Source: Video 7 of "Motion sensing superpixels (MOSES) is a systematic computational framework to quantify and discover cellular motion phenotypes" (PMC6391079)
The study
The authors develop software that tracks small image regions (superpixels) through time-lapse videos, and test it on pairs of human oesophageal epithelial cell sheets seeded either side of a removable 500 µm divider and filmed after it is taken out.

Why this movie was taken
It tests an external perturbation, epidermal growth factor (EGF), on one cell pair. EPC2 (normal squamous oesophagus) carries a red dye and CP-A (Barrett's oesophagus, columnar) a green dye; the dyes label whole populations. Columns, left to right: 0, 2.5, 5, 10 and 20 ng/ml EGF. Top row: fluorescence, red sheet above, green below. Middle row: mesh computed from the red channel (red lines). Bottom row: mesh from the green channel (yellow lines). Mesh lines join superpixels that were neighbours at the start and follow their tracked positions; they are not cell outlines. Medium is probably 5% serum (from the text, not the caption). One image per hour, 0 to 144 h (printed clock). Scale bar 500 µm.

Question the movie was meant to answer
Does EGF dose alter how the two sheets move and the interface between them, and how does each mesh change?

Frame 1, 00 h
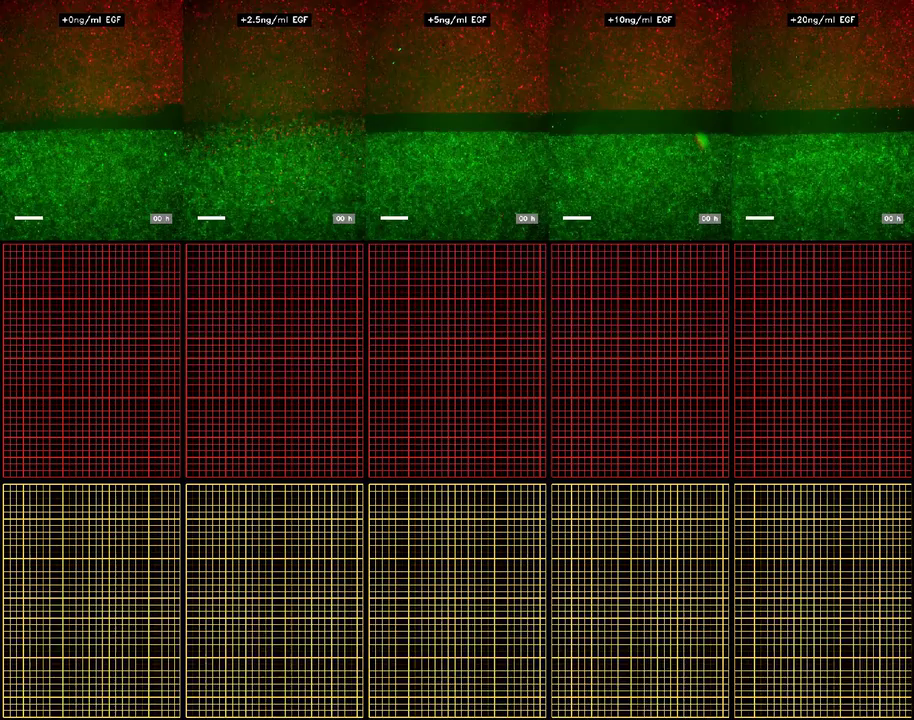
Two living epithelial sheets face each other across a cell-free strip: EPC2, normal squamous oesophageal cells, and CP-A, columnar cells from Barrett's oesophagus. In epithelia generally, losing a neighbour leads edge cells to extend lamellipodia and pull on followers through cadherin junctions, so the sheet advances as a unit until contact restrains it. EGF, acting through EGFR and then ERK and PI3K, typically promotes migration and proliferation and can loosen cell-cell adhesion. The dose series therefore asks whether stronger growth signalling changes how the sheets advance and whether they hold a stable boundary after meeting. Serum probably supplies some growth factor even at 0 ng/ml.

At 0 h the sheets are still separate at 5, 10 and 20 ng/ml, with straight edges and an open strip somewhat narrower than the 500 µm scale bar. The strip is narrower and uneven at 0 ng/ml. At 2.5 ng/ml there is no clear gap, and EPC2-labelled cells already lie over the CP-A margin, probably from seeding leakage or divider removal, so that well starts from a different condition. EPC2 label is patchy and CP-A label dense, which may reflect dye uptake as much as cell density. Both meshes are undeformed grids, since no motion has yet been tracked.

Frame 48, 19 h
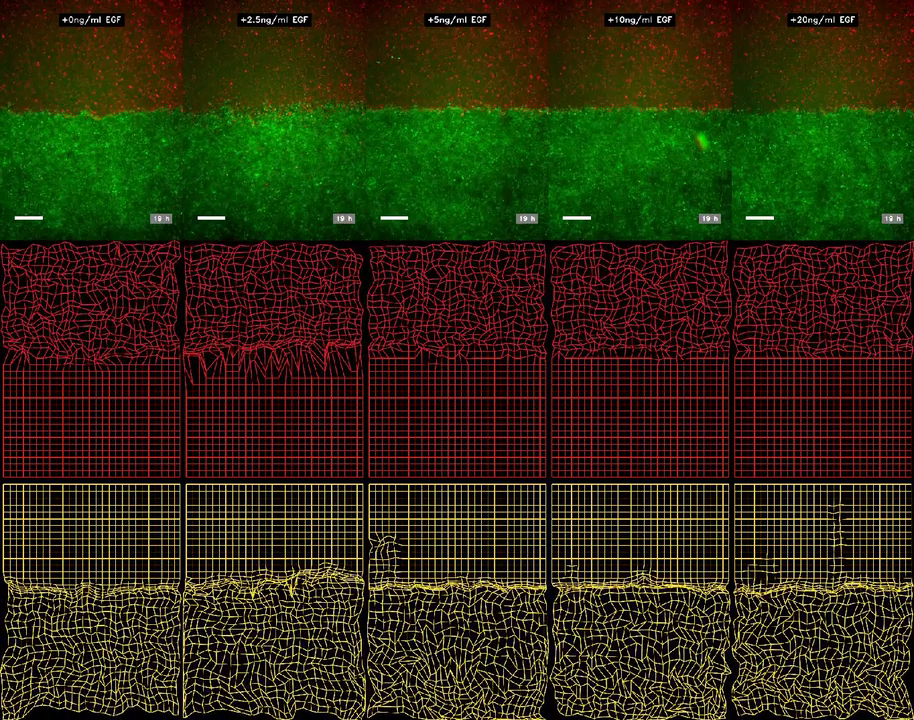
CP-A cells have closed the strip largely on their own, while the EPC2 front has barely advanced. At 5, 10 and 20 ng/ml, CP-A crossed roughly 400 µm, slowly over the first 6 h and then faster, meeting EPC2 near where the EPC2 edge began. The lag fits edge cells polarising and building lamellipodia before followers join in. CP-A's lead may reflect stronger crawling, or pressure from a denser sheet. The 0 ng/ml gap also closed, so added EGF is not required; with unequal starting gaps, no dose effect is clear yet.

Contact has not stopped CP-A everywhere: at 5 ng/ml, the front continues slightly into EPC2 territory from 16 to 19 h, probably pushing it back. At 2.5 ng/ml, the EPC2 mesh margin retracts from its untracked neighbours, stretching links into spikes, so the overlying EPC2 cells are probably being carried back by CP-A. The CP-A mesh crowds at its front because superpixels advance against untracked, stationary ones, not necessarily because cells are compressed.

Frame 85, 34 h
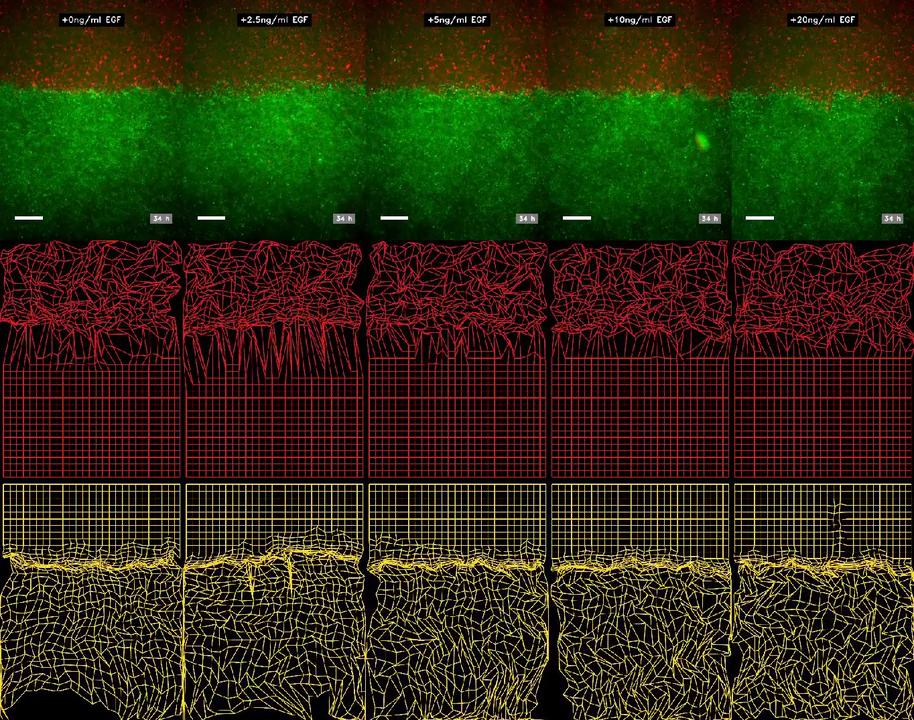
CP-A now pushes EPC2 back in every well, so contact has not yet produced a stationary boundary. Without added EGF, the interface moves steadily about 400 µm into EPC2 territory, near 27 µm/h. The EPC2 mesh margin retreats with it, stretching its links to the untracked grid, and EPC2 superpixels crowd near contact, which suggests displacement and probably compaction rather than CP-A sliding over a stationary layer.

A dose trend is emerging: the interface moves less at 10 and especially 20 ng/ml, roughly 220–270 µm, and EPC2 spikes are shorter. At 0 and 2.5 ng/ml, the CP-A mesh stays fairly ordered and its rear lifts from the field edge; front and rear cells travel at nearly the same speed, so the sheet advances as a body. At 10 and 20 ng/ml the rear lifts little and the mesh tangles, showing neighbours moving less coordinately, while 5 ng/ml lies between. EGF may be loosening junctional coupling, or boosting EPC2 resistance; dye tracking cannot separate these, and each dose is one well with unequal starting conditions.

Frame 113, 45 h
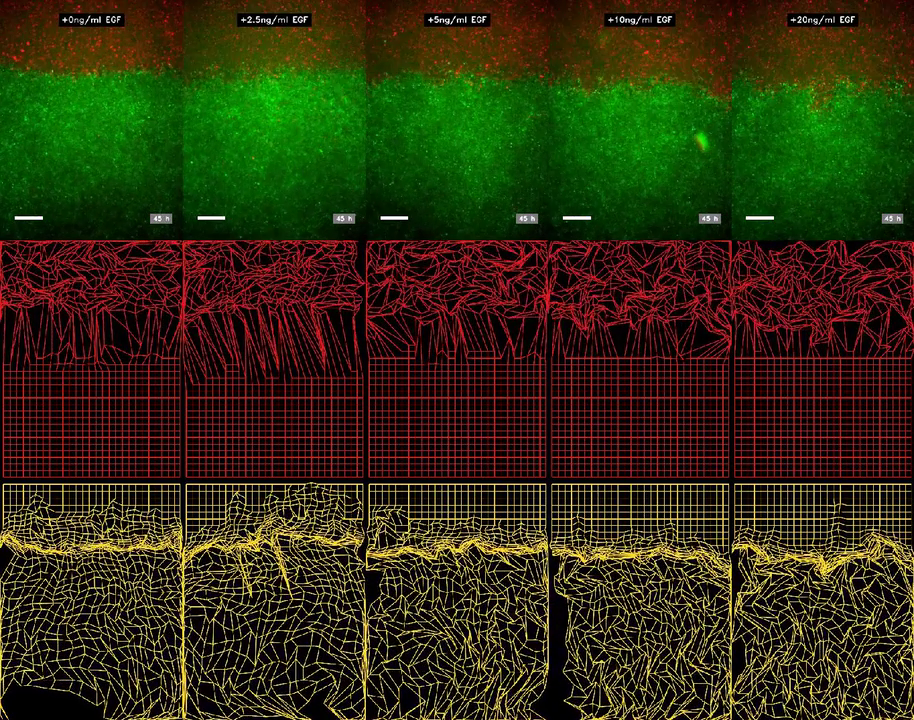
CP-A's advance is now clearly graded by EGF dose. At 0 and 2.5 ng/ml, CP-A displaces EPC2 by roughly another 300 µm in 11 h, without obvious slowing. The interface moves about 250 µm at 5 ng/ml, around 150 µm at 10 and about 100 µm, unevenly, at 20 ng/ml. EPC2 mesh links lengthen to match, and at 2.5 ng/ml they also tilt, so that EPC2 sheet is shearing sideways as it retreats.

At 20 ng/ml, a tongue of EPC2 cells deepens into CP-A while CP-A moves forward beside it, and EPC2 also holds back one end of the front at 10 ng/ml. EGF is probably strengthening EPC2 crawling or growth, or weakening the junctions and cables that keep an epithelial front straight.

Behind the fast fronts, CP-A no longer moves as one body. At 0 ng/ml the front still runs near 30 µm/h while the rear has almost stopped, and at 2.5 ng/ml the rear has begun to drift away from EPC2. The sheet is therefore lengthening, so cell spreading or proliferation must now supply area. The disturbed mesh ahead of the front is probably faint signal over moving EPC2, not invading CP-A cells.

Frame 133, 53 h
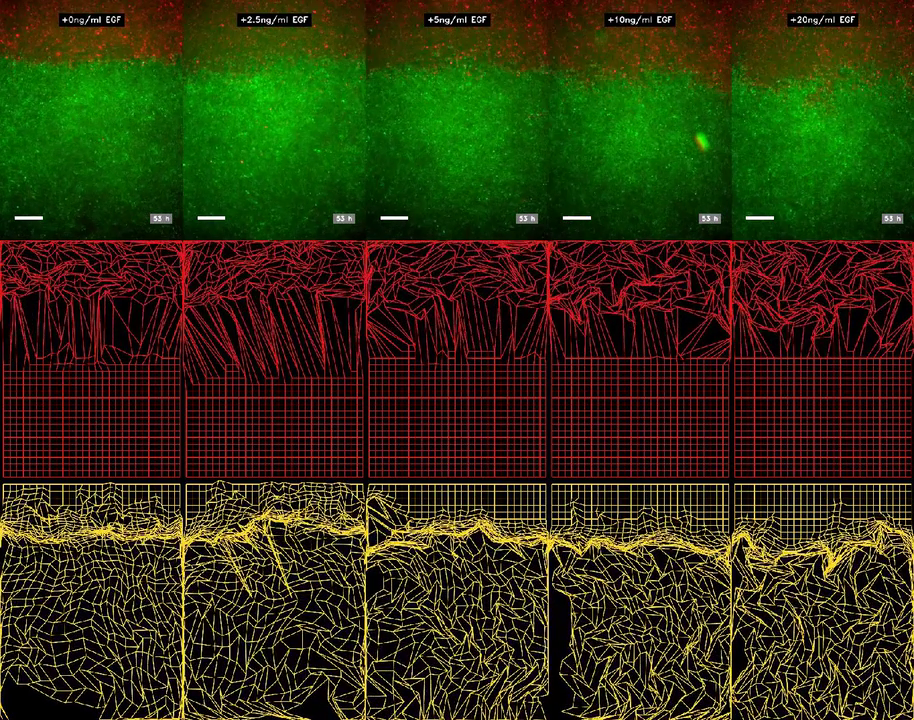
CP-A is still displacing EPC2 in every well, some 35 h after the sheets met, but the untreated CP-A sheet is now flowing in two directions. At 0 and 2.5 ng/ml the cells near the interface still push forward at about 25–30 µm/h, whereas cells more than about 1.3 mm behind them have turned round and drift rearward at up to 10–16 µm/h. The sheet is expanding both ways, probably because growth and crowding push outward, or because cells pulled forward earlier are recoiling; division was not imaged. With more EGF the rear is slow but has not clearly turned.

The interface gains about 200 µm in 8 h at 0, 2.5 and 5 ng/ml, while 10 and 20 ng/ml lag at roughly 130–150 µm with ragged fronts. At 0 ng/ml it stays nearly straight. At 20 ng/ml, the EPC2 tongue holds its ground as CP-A advances beside it, so resistance is local.

The EPC2 links keep lengthening and tilting at 2.5 ng/ml, showing continued retreat with shear. Crowding of the EPC2 mesh is weaker evidence of compaction than I suggested, because tracks reaching the field edge cannot leave; those cells may simply be moving out of view.

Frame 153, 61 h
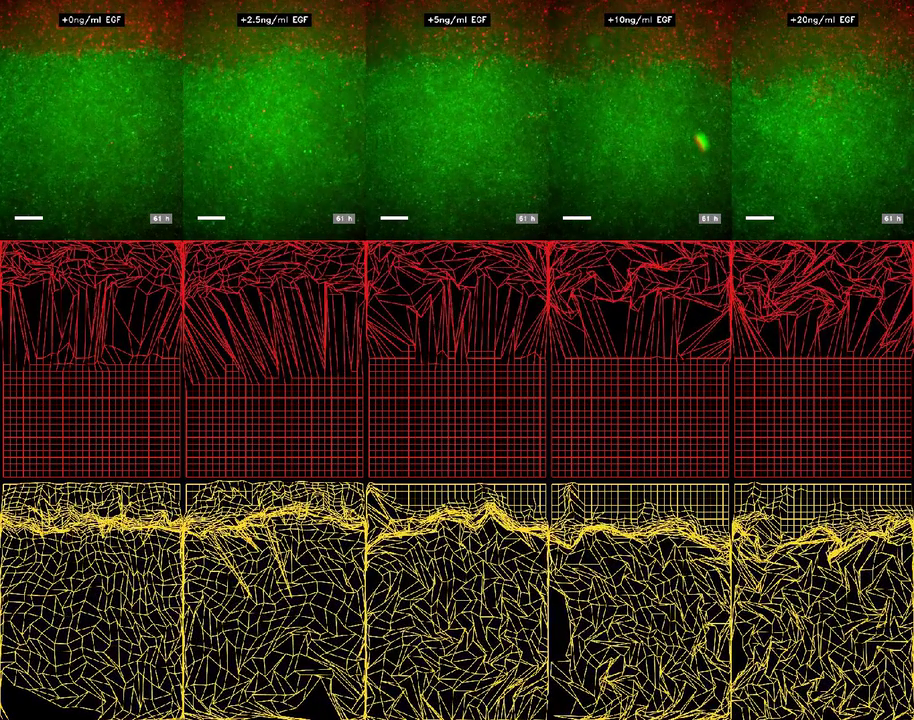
CP-A is still displacing EPC2 in every well, but at 2.5 ng/ml the push is failing: that front gains only about 70–100 µm in 8 h, less than half its previous pace. At 0, 5 and 10 ng/ml it gains roughly 170–200 µm, so 10 ng/ml has caught up in rate while keeping its earlier lag in position; 20 ng/ml gains about 90–160 µm, unevenly.

The reversal inside CP-A has spread forward. At 0 and 2.5 ng/ml, cells from about 1 mm behind the interface to the rear now flow away from EPC2 at up to 13–18 µm/h, and weaker rearward drift has begun at 10 ng/ml. Only a narrowing band of CP-A still pushes, so spreading and possibly proliferation, not bulk translation, sustain the advance. In other migrating epithelia, velocity waves pass through the sheet from front to rear (PMC5990758); this one travels from rear to front, as expected if crowding or recoil builds behind.

The EPC2 tongue at 20 ng/ml is giving way: it has shortened and become diffuse, perhaps because its cells were few or loosely anchored and CP-A pressed from both sides. EPC2 still holds back one end at 10 ng/ml, and CP-A bulges forward at 5 ng/ml.

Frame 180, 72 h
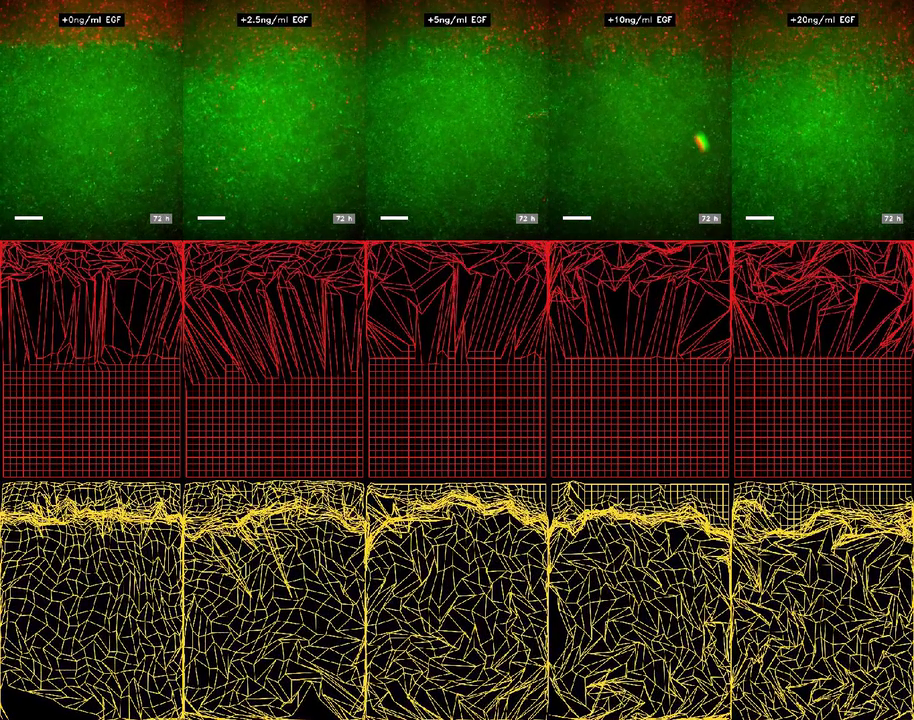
CP-A at 2.5 ng/ml has lost its push and is being turned back: its front stalls at about 65 h, and by 70–72 h CP-A and EPC2 both move away from the EPC2 side at roughly 8–10 µm/h. The two sheets recoil together and unevenly along the front, so this is tissue movement, probably EPC2 compressed at the far side re-expanding as CP-A drains rearward.

At 0 ng/ml the front gains only about 130 µm in 11 h, roughly half its recent rate per hour, and is almost still at 72 h. CP-A deeper in that sheet still flows rearward at about 15 µm/h. Forward push has therefore run down before cell motion has. The interface stays sharp and nearly straight, with brightly labelled EPC2 packed along it.

At 5, 10 and 20 ng/ml CP-A keeps advancing at close to 20 µm/h, about 150–250 µm, so higher doses are now the faster ones. Their contact zones are less orderly: EPC2 specks lie among CP-A across a broad margin at 2.5, 10 and 20 ng/ml, where the former tongue has dispersed into scattered cells. EGF may be loosening junctions so that cells mix, although leftover debris or overlying cells could look the same, and the 2.5 ng/ml well began with overlap.

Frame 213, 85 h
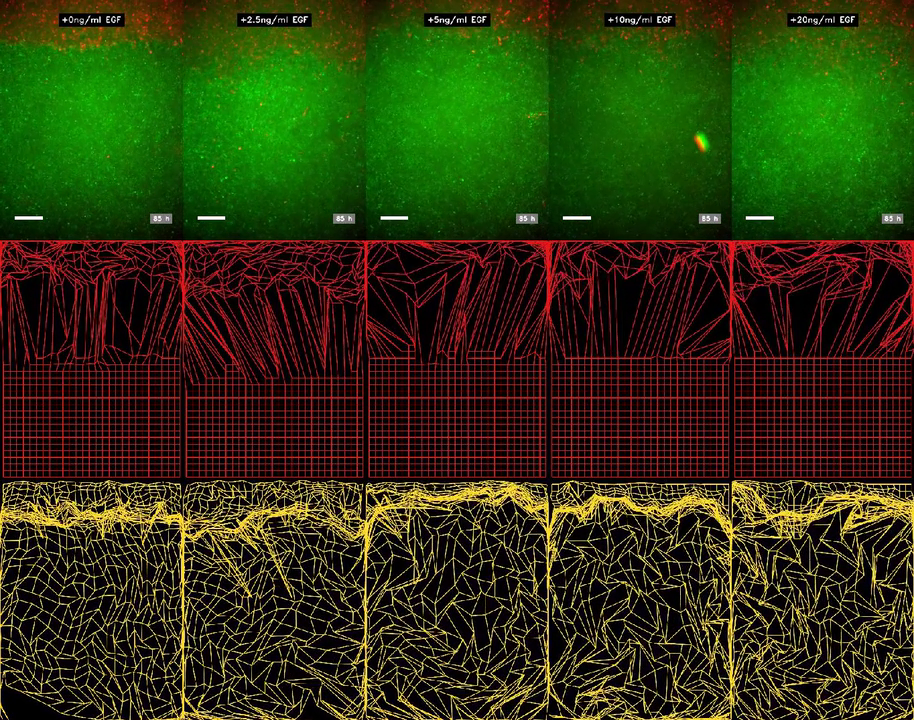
The untreated pair has settled into a boundary: CP-A stopped displacing EPC2 at about 72 h at 0 ng/ml, and the front has since stayed within a few tens of micrometres, sharp and nearly straight. Cell movement throughout both sheets has fallen from about 9 to 3 µm/h, so the whole tissue is arresting, not just its edge. Crowding on both sides has probably balanced the push and restrained crawling, as in jamming epithelia.

At 2.5 ng/ml, CP-A has given ground. The EPC2 edge has moved back by roughly 100 µm or more since its furthest retreat, faster at one end, with both sheets travelling together before slowing to about 3 µm/h. That interface is blurred and dotted with EPC2 specks.

With more EGF, CP-A still advances: about 200 µm at 5 ng/ml, slowing from 80 h, and roughly 250–300 µm at 10 and 20 ng/ml. The dose order of front speed is now the reverse of that at 45 h, so the early lag did not mean lasting EPC2 resistance. EGF may be keeping these cells motile through ERK and delaying contact restraint; in confluent keratinocytes, EGF sets arrested sheets moving through EGFR, ERK and AKT (PMC12866692).

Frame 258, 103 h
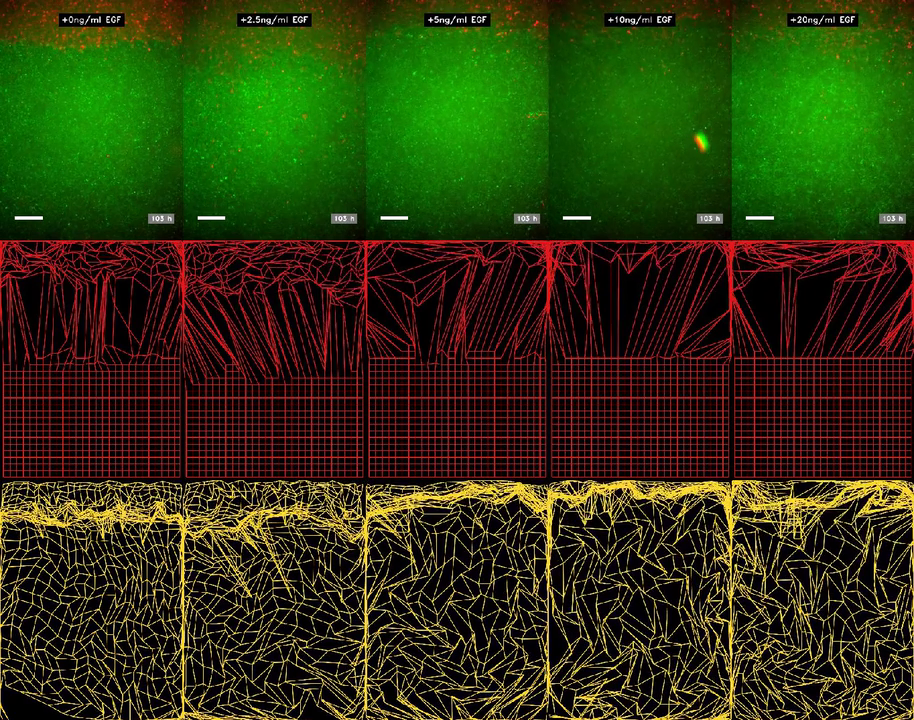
The untreated boundary has now held for about 30 h, so this pair has reached a lasting mechanical balance rather than a pause. At 0 ng/ml the CP-A front stays sharp in the same place, and cells in both sheets barely move. The 2.5 ng/ml interface has also settled, blurred and dotted with EPC2-labelled specks, so stopping and keeping the cells apart are separable properties.

CP-A at 5 ng/ml has now stopped as well. Its front slowed through 80–88 h and has been still since about 90 h, leaving a strip of EPC2 roughly half a millimetre deep in view. Added EGF therefore did not prevent arrest here; it came nearly 20 h later than without EGF, and further into EPC2 territory.

At 10 and 20 ng/ml CP-A keeps gaining ground, roughly 250–300 µm in 18 h, but slows from about 16–23 to 9 µm/h. The few EPC2 cells left in view are carried toward the field edge with it. EGF is probably prolonging motility in a dose-graded way while crowding gradually restrains it.

At 20 ng/ml, a patch of CP-A mesh is left behind the front, yet labelled cells around it all move forward, so this is probably lost tracking rather than counterflow.

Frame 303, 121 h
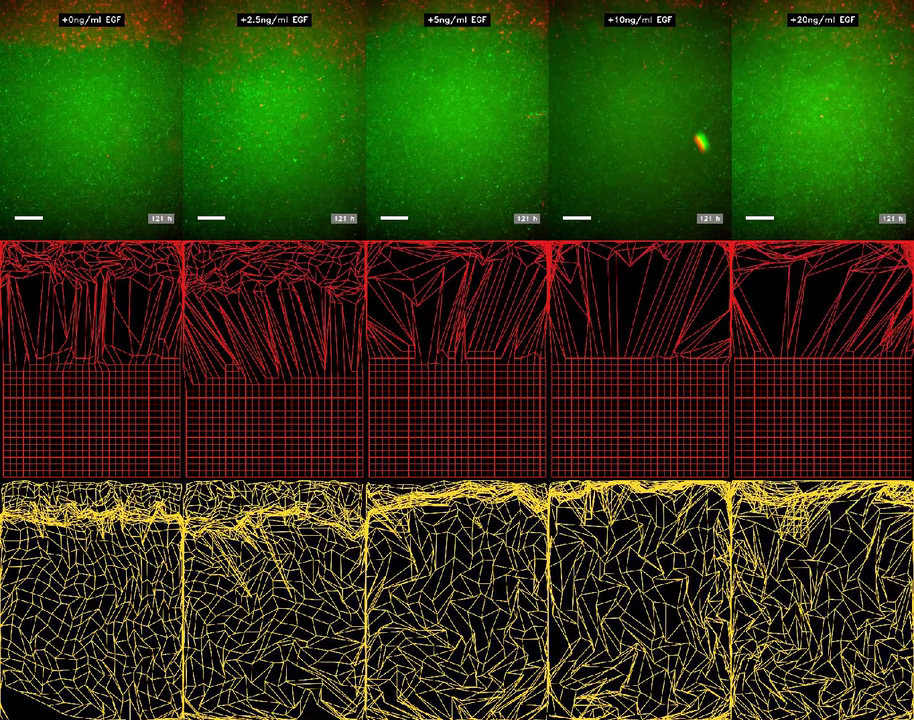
The untreated sheets are still in mechanical balance: the 0 ng/ml boundary has now held for nearly 50 h, sharp and nearly straight, with almost no cell movement in either sheet. At 2.5 ng/ml the interface is equally stationary but still blurred, so a low dose permits arrest without restoring a clean margin. At 5 ng/ml the boundary reached earlier also holds, with a strip of EPC2 still beyond it.

CP-A at 10 ng/ml has crept about another 100 µm and then come to rest at about 117 h, the next well in the dose order to arrest. Only at 20 ng/ml does the front still creep, by roughly 100–150 µm over 18 h and at about 6 µm/h now, with the EPC2 remnant retreating before it. That movement is confined to cells near the interface; CP-A further back is almost still. Sustained EGFR signalling is probably keeping these cells motile despite crowding, although the field edge hides part of these fronts.

At 20 ng/ml a haze in the EPC2 channel rises across the CP-A area, so EPC2 stands out less clearly; this could be dye released from dying cells or background, and need not mean EPC2 loss.

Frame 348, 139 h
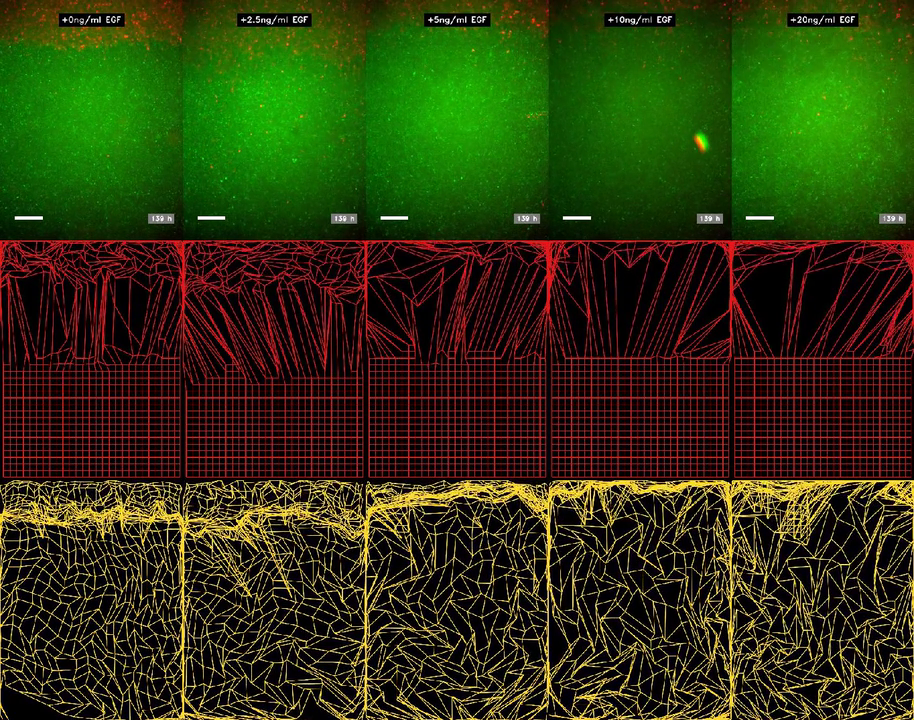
Four of the five cultures are at standstill, and only at 20 ng/ml is tissue still moving. At 0 ng/ml the boundary has held, sharp and nearly straight, for over 65 h; at 2.5 ng/ml it is equally still but blurred; at 5 ng/ml it has held for nearly 50 h and at 10 ng/ml for about 20 h. Cells on both sides of these interfaces barely move.

At 20 ng/ml, the leading CP-A cells and the EPC2 remnant continue toward the field edge at about 5 µm/h, roughly 100 µm in 18 h, and the EPC2 mesh points retreat to match. CP-A more than about half a millimetre behind has stopped, so restraint has reached the bulk of the sheet but not its front.

The later arrest at each step from 5 to 20 ng/ml fits EGF prolonging motility until crowding prevails, or lasting longer in the medium before cells use it up; EGF was not measured. Tracks pinned at the field edge would look still even if cells moved beyond it, so the mesh alone understates late motion at 20 ng/ml.

The lagging CP-A mesh patch there keeps its grid-like spacing, as expected for poorly tracked superpixels left behind.

